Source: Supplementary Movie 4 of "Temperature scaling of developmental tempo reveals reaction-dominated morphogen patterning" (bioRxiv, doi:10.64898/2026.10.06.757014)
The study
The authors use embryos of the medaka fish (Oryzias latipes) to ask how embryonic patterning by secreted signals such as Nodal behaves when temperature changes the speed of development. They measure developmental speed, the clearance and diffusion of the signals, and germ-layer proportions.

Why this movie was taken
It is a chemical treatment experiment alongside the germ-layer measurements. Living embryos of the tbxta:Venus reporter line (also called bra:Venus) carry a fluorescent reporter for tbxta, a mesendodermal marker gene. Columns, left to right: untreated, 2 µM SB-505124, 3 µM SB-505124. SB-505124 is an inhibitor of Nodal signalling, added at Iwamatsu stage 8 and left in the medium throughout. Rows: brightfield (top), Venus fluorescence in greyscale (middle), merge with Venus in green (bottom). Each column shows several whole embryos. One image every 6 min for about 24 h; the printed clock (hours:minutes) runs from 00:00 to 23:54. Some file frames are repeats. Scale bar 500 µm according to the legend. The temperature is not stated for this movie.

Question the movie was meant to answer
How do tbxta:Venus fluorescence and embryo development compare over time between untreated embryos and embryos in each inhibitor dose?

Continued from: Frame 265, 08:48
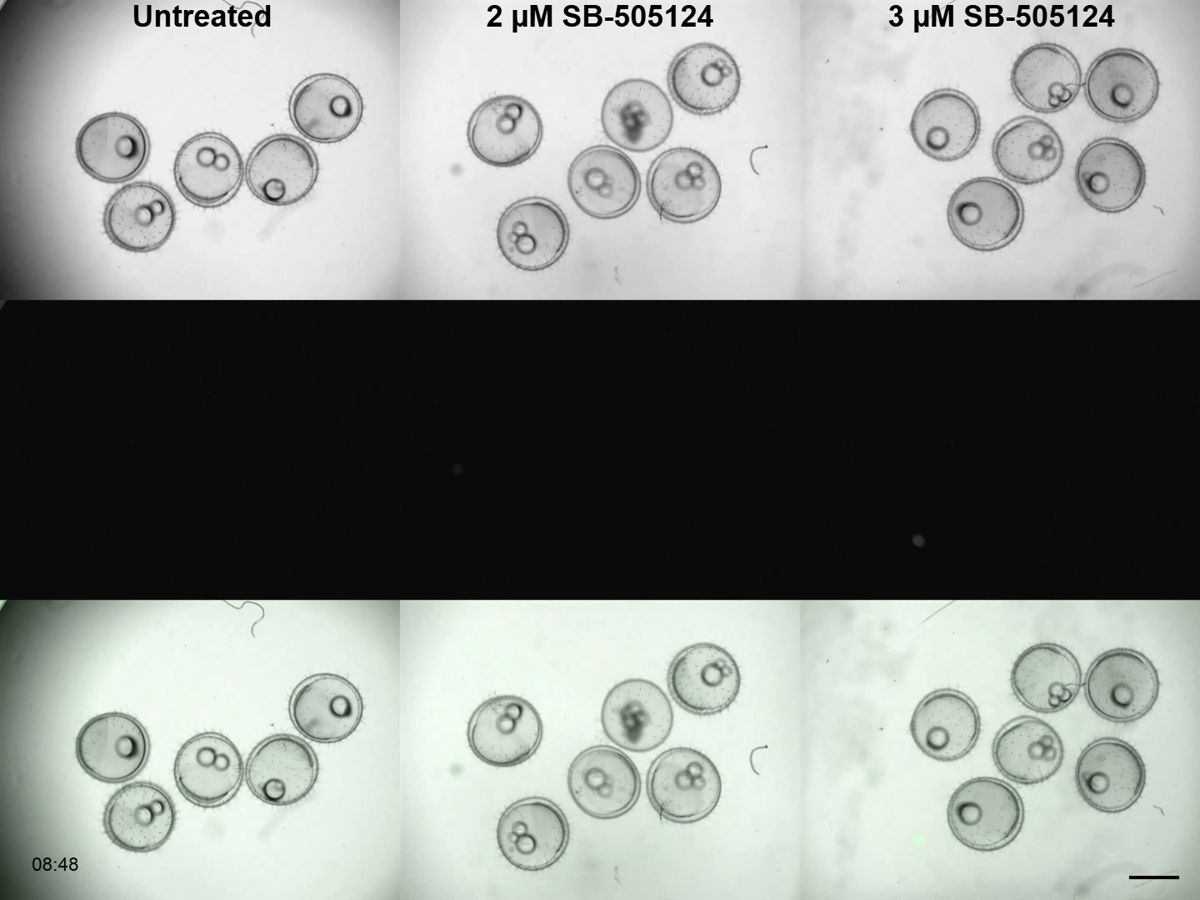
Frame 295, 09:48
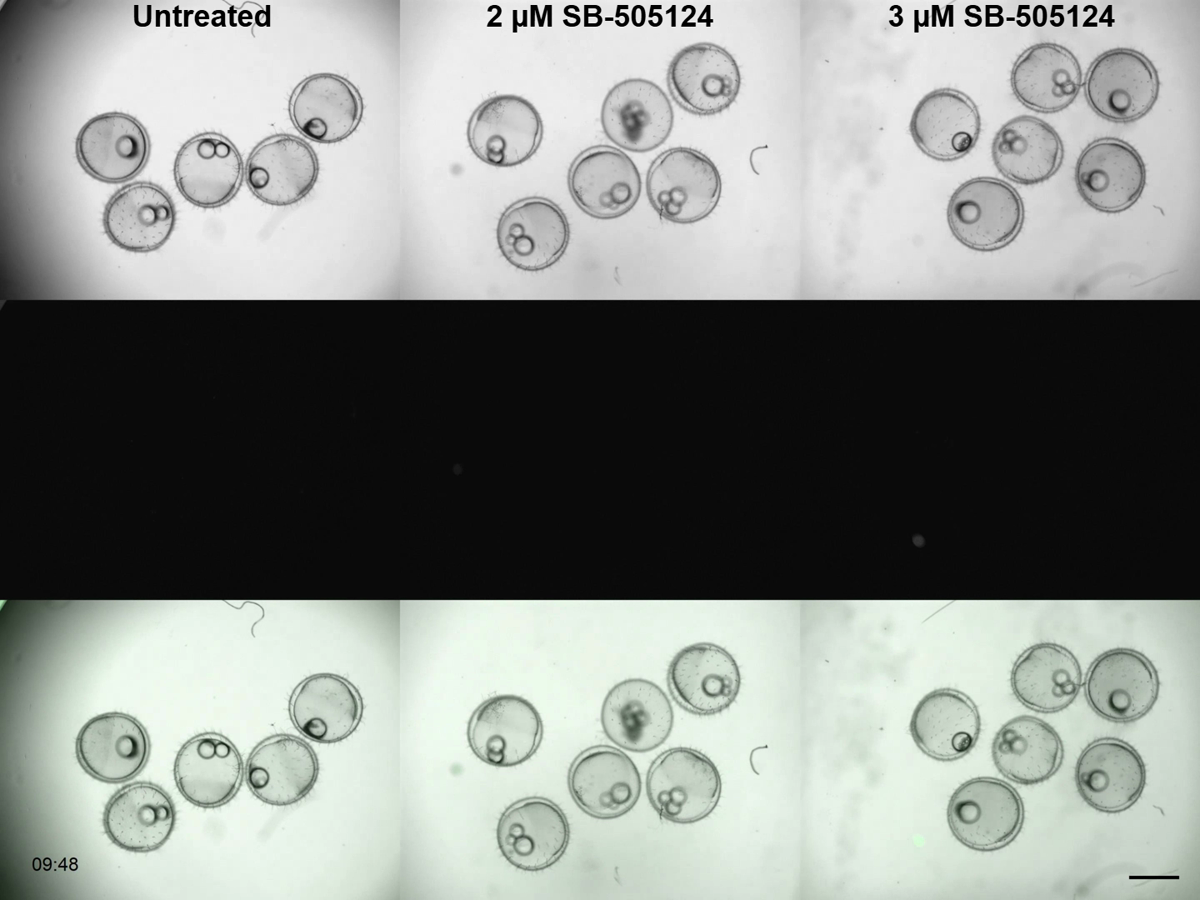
The embryos are now turning inside their chorions, and the turning begins to look like an activity of living blastoderms. In the leftmost 2 µM egg, the droplet pair travels from the top through the left side to the bottom, over about 40 minutes from 08:54. Droplets in the upper-right untreated, central 2 µM and central 3 µM eggs also move substantially. Neighbouring eggs turn in different directions, and the egg with the dark mass stays still, so stage drift cannot explain it. Rhythmic blastoderm contractions, known in medaka around gastrulation, are a likely driver, though no contraction is resolved. Several developing eggs barely turn, and both doses permit turning.

Epiboly keeps pace across the groups. By about 09:12–09:36 the sheet's edge crosses near the middle of the yolk in the leftmost untreated and lowest 2 µM eggs, which have hardly turned, and in the leftmost 3 µM egg. Nodal inhibition therefore does not noticeably slow spreading at either dose.

tbxta:Venus may just be appearing: from 09:24 an extremely faint spot lies at the end of the blastoderm crescent in the upper-right untreated embryo and moves with it as the egg turns. That is where margin expression should start, but it is too close to background for comparing doses.

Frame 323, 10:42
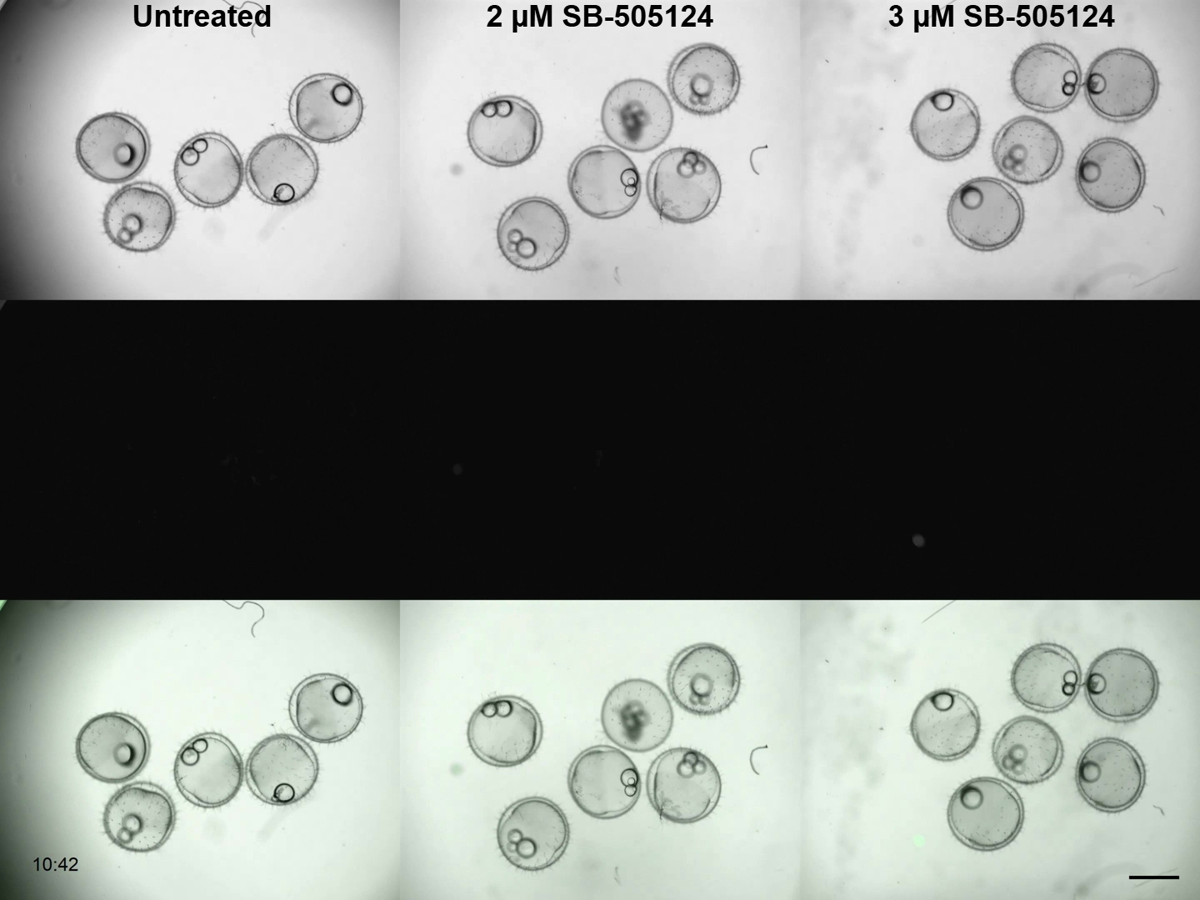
The embryos are keeping up sustained turning inside their chorions, and tbxta:Venus is probably switching on. The leftmost 2 µM embryo carries its droplets from bottom round the right side back to the top, nearly completing the revolution begun around 08:54. Two right-hand untreated embryos and the central 2 µM embryo turn the opposite way, and the leftmost and upper-right 3 µM embryos also turn, in opposite senses. The outline itself now changes shape: from about 10:24 the lower-left untreated embryo flattens along one side and pulls away from its chorion, then looks squarer by 10:36, as it starts to turn. Such deformation is the first direct hint of contraction behind the turning. Neither inhibitor dose prevents turning; the egg with the dark mass stays still and round.

The faint spot in the upper-right untreated embryo travels round with its blastoderm edge until about 10:30, supporting real expression rather than noise. Traces also appear at the facing edges of its two neighbours. In the central 2 µM embryo, a faint mark from about 10:24 shifts a quarter turn along with the droplets, so 2 µM may not abolish tbxta; incomplete block or Fgf/Wnt input could explain this. No embryo signal is convincing at 3 µM, but everything is too near background to compare doses.

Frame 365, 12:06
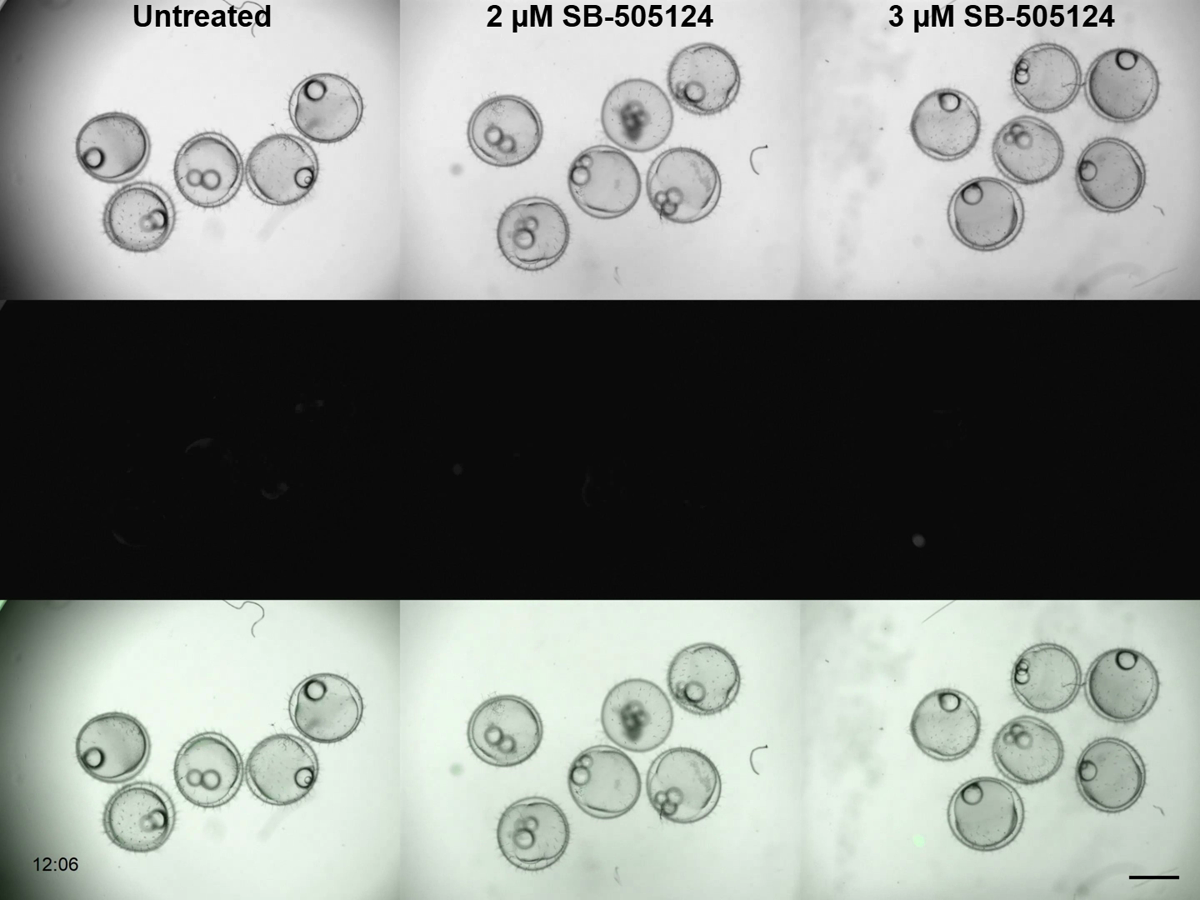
The embryos now visibly contract while tbxta:Venus accumulates. In the leftmost 2 µM embryo, deep pinches indent the outline from about 11:00 and move to a new place from one image to the next as the droplets swing; the leftmost 3 µM embryo also buckles, at 11:30 and 11:54. The egg with the dark mass stays round and still. Contraction of the blastoderm surface is thus the best explanation for turning, and it persists at both doses. The leftmost 3 µM droplet goes from the top through the right side to the bottom and back to the top between 11:24 and 12:06, so Nodal inhibition probably spares this activity.

By 12:06 four of five untreated embryos carry faint marks. The central and lower-left embryos show short arcs along one edge, opposite their droplets, and the two right-hand embryos show small patches. This fits mesendoderm forming at the blastoderm margin, seen edge-on in some eggs, though rotation hides whether a full ring exists.

The central 2 µM embryo has a faint, irregular mark that stays with its droplets as it turns, strengthening the case that this dose does not abolish tbxta. The leftmost 3 µM embryo shows a thin, barely detectable line at 11:48. Venus looks weaker in treated embryos, as reduced Nodal signalling would predict, but delay, loss and viewing angle cannot yet be separated.

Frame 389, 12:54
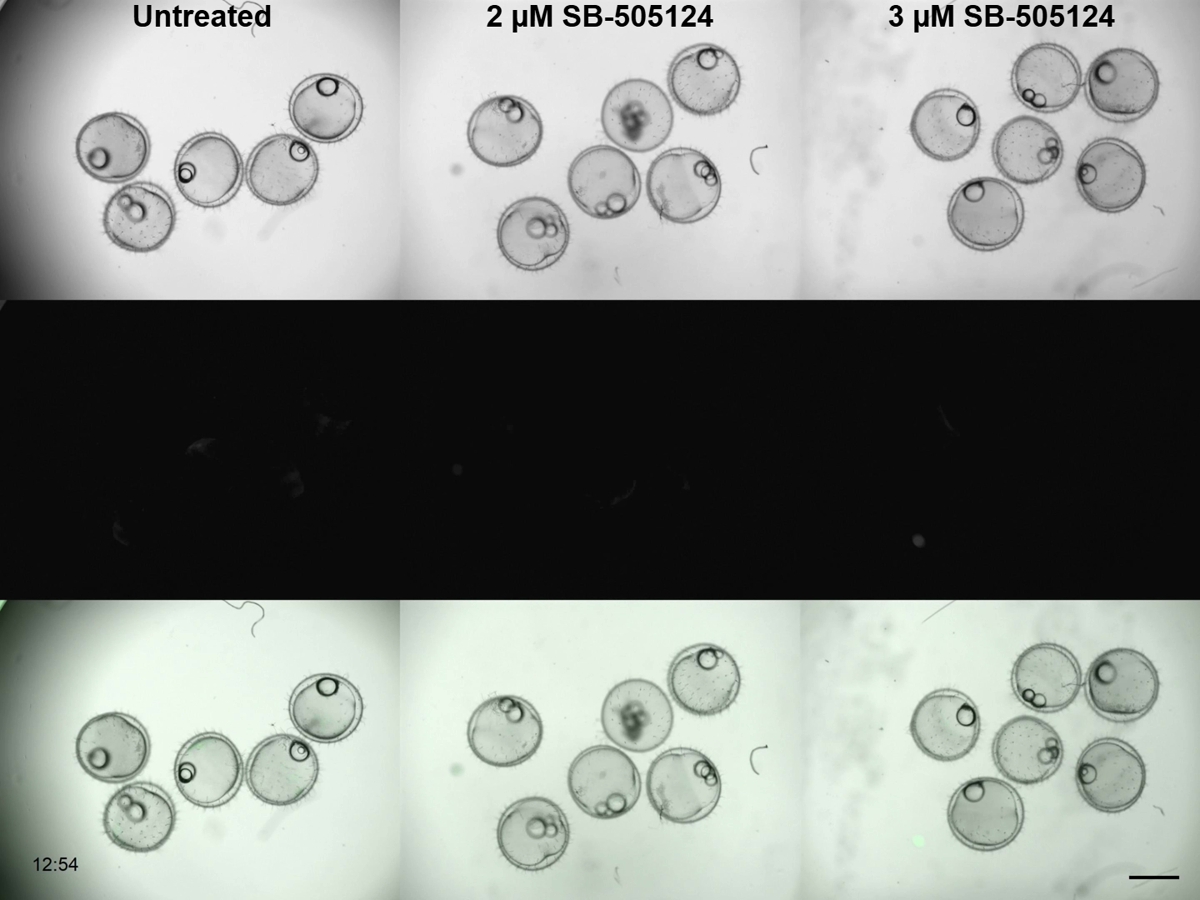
The embryos continue to build up tbxta:Venus, and it now looks real at both inhibitor doses, though faint. In the central 2 µM embryo, a thin, uneven strand goes round more than a full turn with the droplets. In the leftmost 3 µM embryo, the doubtful trace has become a thin line that is plain from about 12:12 and shifts orientation as the egg turns. Neither dose therefore abolishes tbxta in every embryo; residual Nodal signalling or Fgf/Wnt input at the margin could sustain it.

Venus is broader in the central and two right-hand untreated embryos. In the lower-right one it is a straight band by 12:48 with a brighter spot in its middle, probably the margin with a stronger dorsal site. The treated signals are narrow and seen in few embryos. That would fit a reduced mesendoderm domain, but a margin viewed edge-on also looks narrow.

Turning can reverse: the upper-right untreated and upper-right 3 µM embryos swing one way, then back. Reversal suits the shifting contractions of the blastoderm better than passive settling, and occurs with or without inhibitor.

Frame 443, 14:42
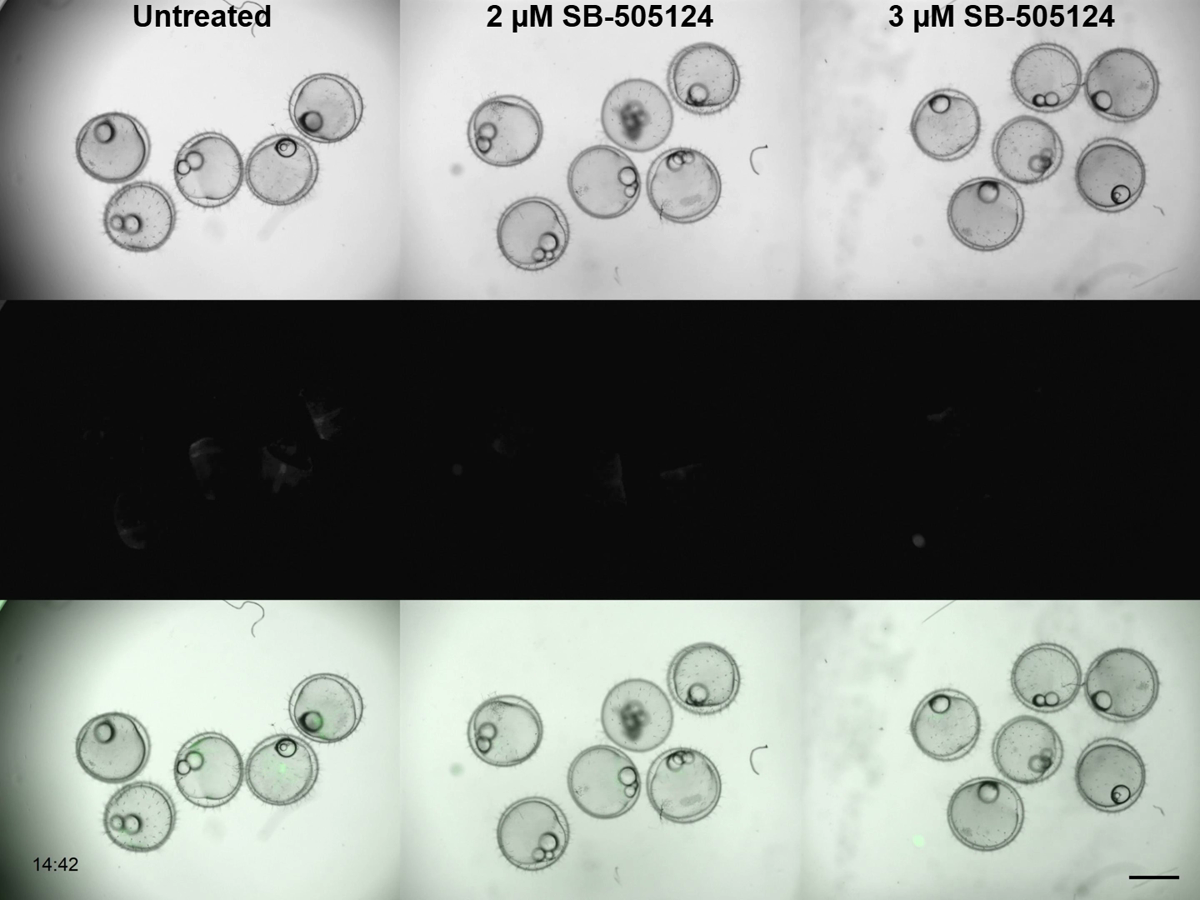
The untreated embryos are building a mesendodermal pattern with more shape to it. In the lower-right one, tbxta:Venus forms a T by about 13:36: a band facing the droplet, with a bright spot at its middle and a stripe leading away. The central and upper-right embryos show a brighter edge with a broader patch extending from it. The edge is probably the blastoderm margin, carried toward the vegetally gathered droplets by epiboly; the bright spot is probably dorsal, and the stripe internalised axial mesoderm, though tissue seen obliquely could look similar.

Venus is graded across doses. At 2 µM, the central embryo's strand becomes a straight band with a small fan, the right-hand embryo gains a narrow band, and the leftmost shows a faint patch. At 3 µM, only the leftmost embryo keeps a clear, short line, and the upper-left has a barely detectable speck. This strengthens partial, dose-dependent loss of Nodal-driven tbxta, although delay remains possible.

In the right-hand 2 µM embryo, grainy islands that lay scattered opposite the droplets have gathered into a dense bar by 13:48, which turns with the embryo. Smaller islands also appear in the leftmost untreated and upper-right 3 µM embryos, so they are probably clumps of blastoderm cells rather than a drug effect. Turning continues at both doses.

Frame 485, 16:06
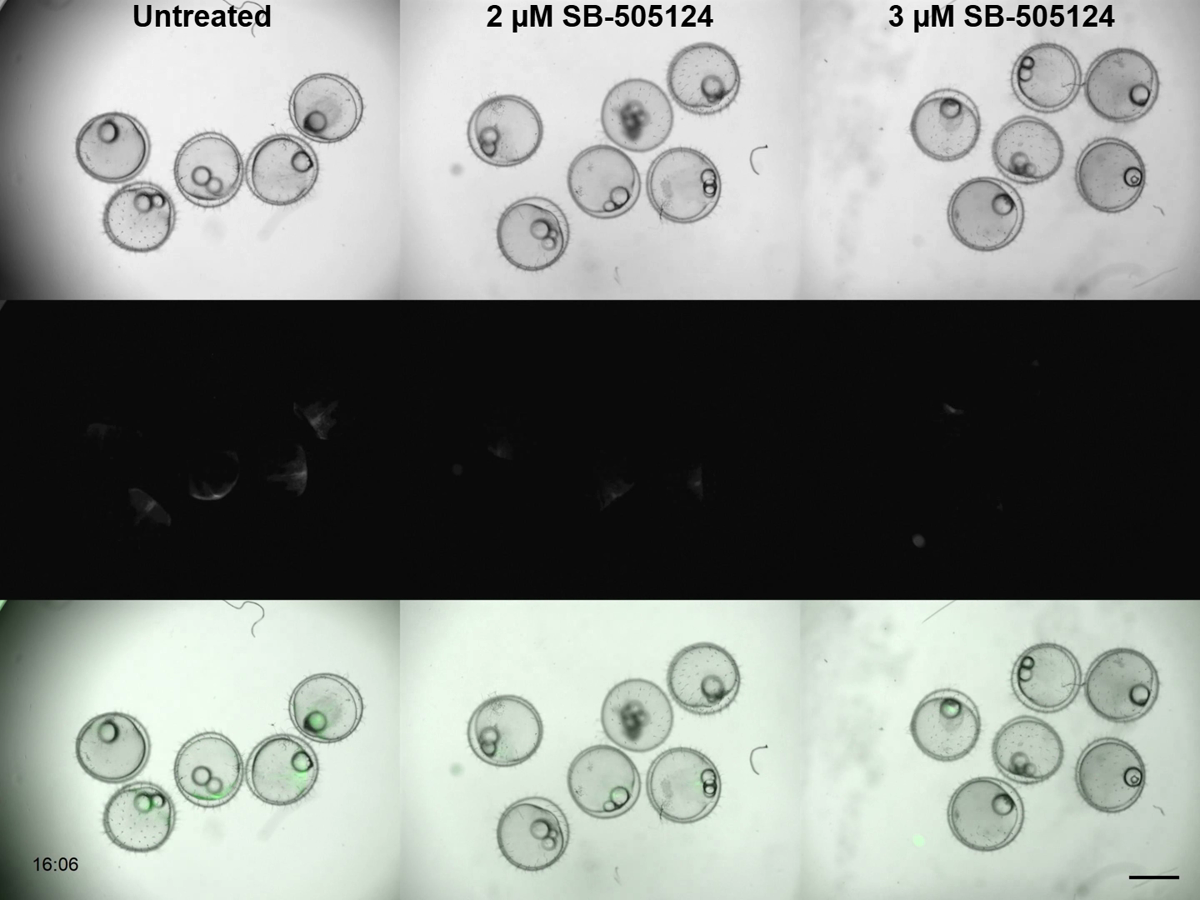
The untreated embryos are laying down what is probably axial mesoderm. In the lower-right one, the T of tbxta:Venus sharpens: its marginal band now lies close to the droplet and the stripe running away from it is brighter and longer by 15:48. The upper-right and lower-left embryos show similar stripes within a fan, strengthening the earlier reading of internalised axial mesoderm, probably future notochord. The central embryo's Venus becomes a curved arc as it turns, fitting a marginal ring seen obliquely, and the leftmost now has a faint patch too.

At 2 µM, three embryos keep small, dim fans or bands without a clear stripe. At 3 µM, the leftmost embryo has a short, slightly brighter patch, and tiny specks lie near the droplets of two others. Those droplets were present and dark for the first 14 hours, so the specks are probably residual expression rather than droplet autofluorescence. Nodal inhibition thus seems to shrink the tbxta domain, particularly its axial part, though delay is not excluded.

Turning continues with or without inhibitor: the leftmost 2 µM and upper-left 3 µM embryos travel most of a revolution in opposite directions, so weak Venus there does not reflect general inactivity.

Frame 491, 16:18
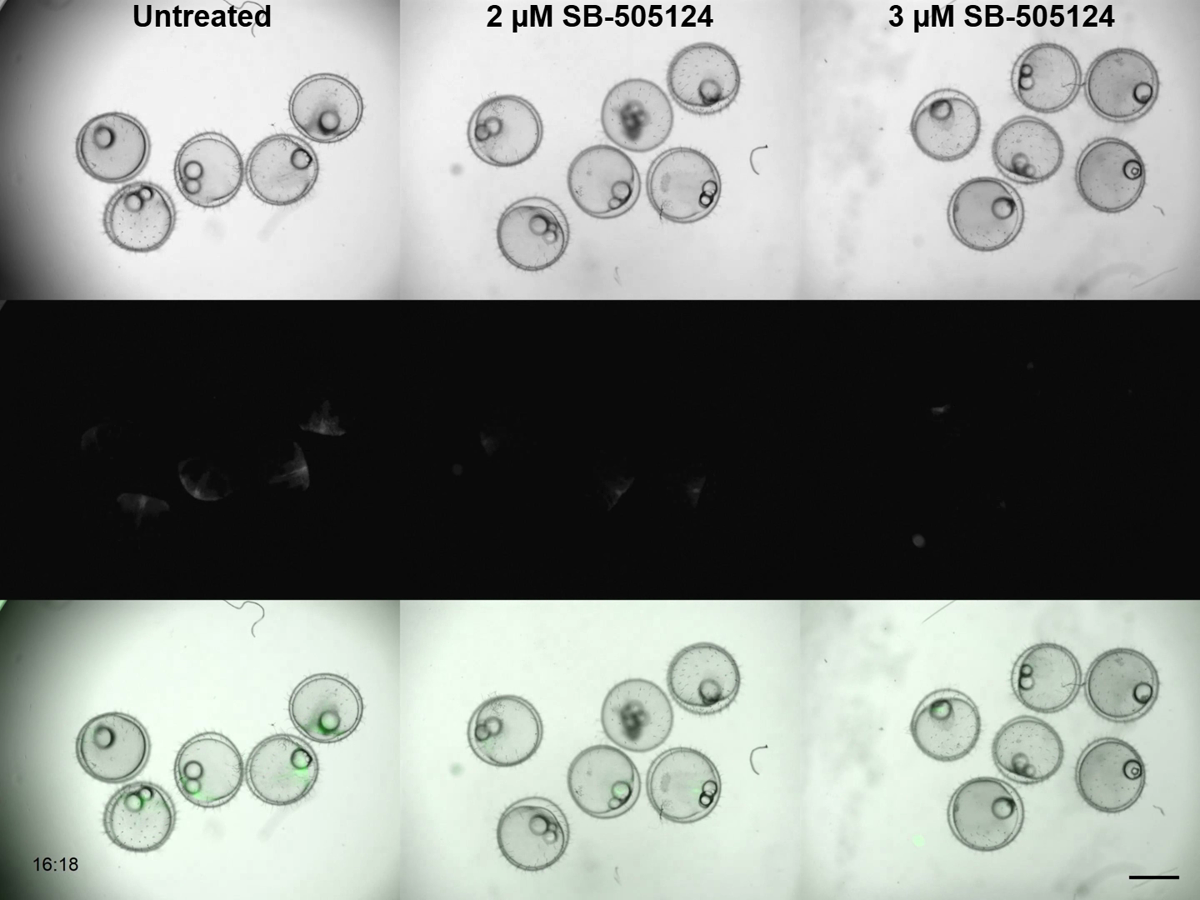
The central untreated embryo now shows that its mesendoderm forms a ring. As the embryo turns, its tbxta:Venus arc opens into a nearly complete loop around the droplet region, with a brighter wedge projecting from one part of the rim. The loop is probably the blastoderm margin around yolk still uncovered by epiboly, and the wedge the dorsal, axial mesoderm. This supports the earlier reading of the arc as a tilted marginal ring. In the lower-left embryo, the fan turns into a T with a stripe leading away from the droplets. Because these shapes appear within 12 minutes as the eggs roll, they reflect viewing angle more than new expression.

At 2 µM, the right-hand embryo's narrow band now reads as a small wedge, so some axial expression may survive. At 3 µM, only the leftmost embryo keeps a clear patch, still short as it moves with the droplet. Turning therefore does not readily reveal a hidden large domain there, which fits reduced mesendoderm, though delay remains possible.

